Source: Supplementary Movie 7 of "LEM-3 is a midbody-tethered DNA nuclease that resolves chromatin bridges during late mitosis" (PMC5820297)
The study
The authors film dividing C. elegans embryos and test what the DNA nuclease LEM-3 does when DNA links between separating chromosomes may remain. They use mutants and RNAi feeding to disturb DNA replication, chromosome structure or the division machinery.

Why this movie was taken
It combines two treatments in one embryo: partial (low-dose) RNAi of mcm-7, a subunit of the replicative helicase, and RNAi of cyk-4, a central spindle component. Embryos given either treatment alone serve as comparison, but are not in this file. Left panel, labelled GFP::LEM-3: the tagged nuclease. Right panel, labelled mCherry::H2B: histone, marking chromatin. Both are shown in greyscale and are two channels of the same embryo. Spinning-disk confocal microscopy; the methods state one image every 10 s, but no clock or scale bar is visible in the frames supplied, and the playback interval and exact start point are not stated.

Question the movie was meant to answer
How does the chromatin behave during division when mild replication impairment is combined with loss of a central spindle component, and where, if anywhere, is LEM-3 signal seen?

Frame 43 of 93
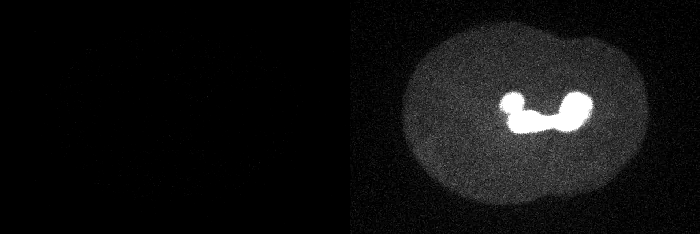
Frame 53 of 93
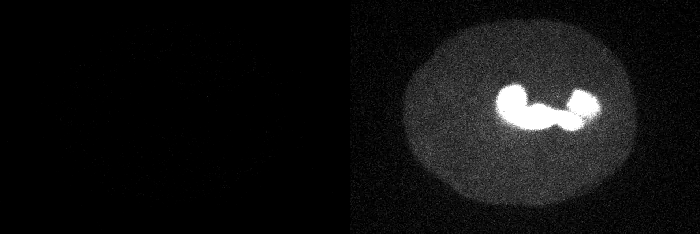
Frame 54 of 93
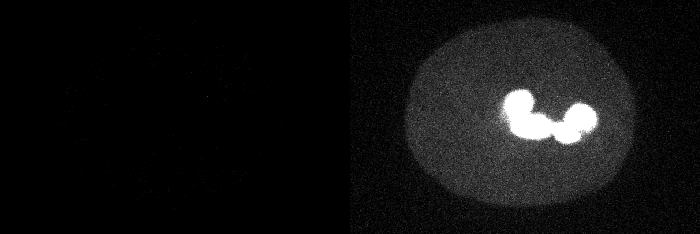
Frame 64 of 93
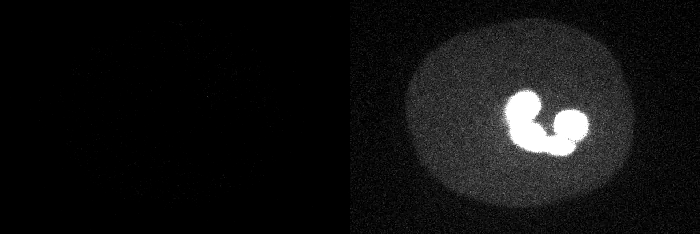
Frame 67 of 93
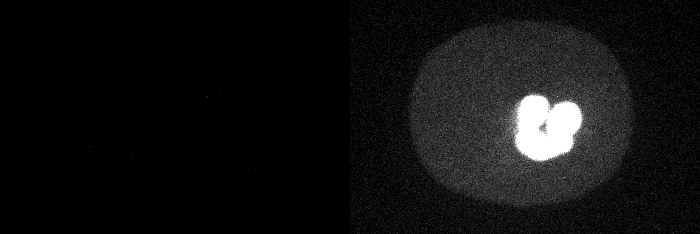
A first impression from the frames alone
The three-lobed cluster may be two cleanly separated sister sets of one parental genome plus one unsegregated lobe of the other. Seen: the plate parts at one end only, giving two free arms (frames 11-19). Each free arm later rounds into a sphere on a thicker base (frames 35-48). A narrow neck appears at the anterior sphere-base junction (frame 58), and a recurrent seam appears at the posterior sphere-base junction (about 56-64, 77-79, 87, 90-93). The two bases merge into one lobe, usually the broadest of the three (frames 66-87). Established: parental chromosomes stay largely apart on the first C. elegans mitotic plate. Inference: the seam and neck may be boundaries between parental genomes, not the sister link. The sister link would then lie inside the bottom lobe, which would be a restitution-like nucleus with up to twice the DNA of each sphere. This explains why the seam recurs at one place and why there are three lobes, not two or four. It would also mean a visible seam says nothing about bridge resolution.

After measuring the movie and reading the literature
One half of the chromosomes parts, half doesn't
In one worm embryo with impaired DNA copying and no working central spindle, one clump of chromosomes separated into two round nuclei while a second clump stayed joined as a third lobe; the clumps may be the mother's and father's chromosomes, but that was not tested in this embryo.

Three tests that the parental reading needs cannot be run here: a parental label, DNA content per lobe and an envelope marker. The film starts after nuclear envelope breakdown and its histone signal is clipped. The one proxy for DNA content, projected area, came out at 1:1.05:1.3, short of the predicted 1:1:2.

What is seen, in one embryo: before anaphase the chromosomes form two clumps, a slim upper one and a broad, ragged lower one, joined by a neck (frames 1-6). At frame 11 the plate splits from its upper end. The split deepens to 15-19 pixels and stops, close to the earlier neck at about 20 pixels. The two free arms round into spheres, the unsplit part becomes a third lobe, and all three collapse together as the furrow regresses. At frames 58 and 60 the posterior sphere is detached from its base while the bridge is unbroken. The seam is not measurable before about frame 49 and fades in much of 66-82.

Two companion movies make a parental reading plausible. With mcm-7 plus zen-4 RNAi, the set that condenses first makes two clean balls, and the slow set makes the arch between them. With mcm-7 RNAi alone, the maternal pronucleus condenses first, and midline chromatin lies toward the paternal side at frame 90, weakly at 89 and not at 88. So 2 of 2 other mcm-7 movies show the bias, one of them weakly, and 0 of 5 other movies show three lobes. Untreated and capg-1 movies showed no such pattern by eye, but lack pronuclear stages.

Supplementary Figure 3 of the source paper prints what appears to be this embryo and marks only the bridge; the text counts bridges in 4 of 9. The nearest precedent, PMC4521082, already scored male-only bridges in an mcm-7 dose series. One-parent bridging is therefore known. What is left is the three-lobed outcome without CYK-4, in a single embryo.

Verdict: the observation holds. That one pronuclear set separated and the other did not is likely (about 65%). That the seam bounds parental compartments and the base is a restitution-like nucleus is less likely (about 40%). An oversized egg-derived set after failed polar body extrusion also remains possible, since no polar body is visible here. Unsaturated stacks with separately tagged sperm and egg histones and an envelope marker would decide it.

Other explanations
1. A few unreplicated regions from both parents linked the plate at one end, and rounding nuclei made the lobes (about 18%). For: saturation makes a thin link look thick; geometry alone can give two arms. Against: the split stops near the pre-existing neck; Movie 6 shows the same with traceable sets.
2. Unequal sets from failed meiosis or a retained polar body (about 10%; can coexist with the main reading). For: no polar body is visible here; cyk-4-depleted embryos in Fig. 2c and Suppl. Fig. 3 contain extra nuclei; the lower clump is larger. Against: both spheres form continuously from the plate arms, and no extra nucleus is seen joining.
3. Seam and neck are optical or display effects between rounded lobes (about 7%). For: the seam fades in about 66-82, and similar gaps appear wherever lobes touch. Against: the posterior sphere is detached at frames 58 and 60 while the bridge is continuous.
4. Multilobed envelope reassembly with no parental meaning: not excluded; overlaps with rival 1.

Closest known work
Nearest: PMC4521082 (opened, passages read). C. elegans mcm-7 RNAi dose series: strong depletion impairs condensation and gives massive first-division bridges; 17-8% doses give occasional bridges. Female chromatin carries stronger mCherry-H2B, so bridges on female and male chromatin were scored separately, with 0.5 for male-only bridges. Same: one-parent bridging after graded mcm-7 RNAi. Left as new: the three-lobed outcome with a seam at the sphere/base junction, in an embryo that also lacks CYK-4 (1 embryo).
PMC7544505 (opened, passages read): parental sets stay apart and form paired nuclei when the envelope persists. Differs: both sets segregate.
PMC4491702 (opened, passages read): Drosophila HP1E paternal effect; paternal chromatin condenses late and bridges at the first mitosis. Different organism and cause.
PMC5058509 (opened, passages read): first-cycle replication stress timing; no parental bridges in the passages found.
PMC8956289: abstract only.

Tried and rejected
DNA ratio per lobe: not possible, chromatin saturated; areas are a weak guide and gave 1:1.05:1.3. Watershed division is unstable in 66-74 and gives no posterior split in 34-46. Pre-breakdown pronuclear CV in Movie 6: no difference (about 0.10 each). Row-half sums in Movie 6: background contaminated, inconsistent, not used. Midline profile in Movie 3: bias at frame 90, small at 89, absent at 88. Condensation ranking can be biased by weaker H2B label on male chromatin. Assigning clumps of the main movie to mother or father: not possible.

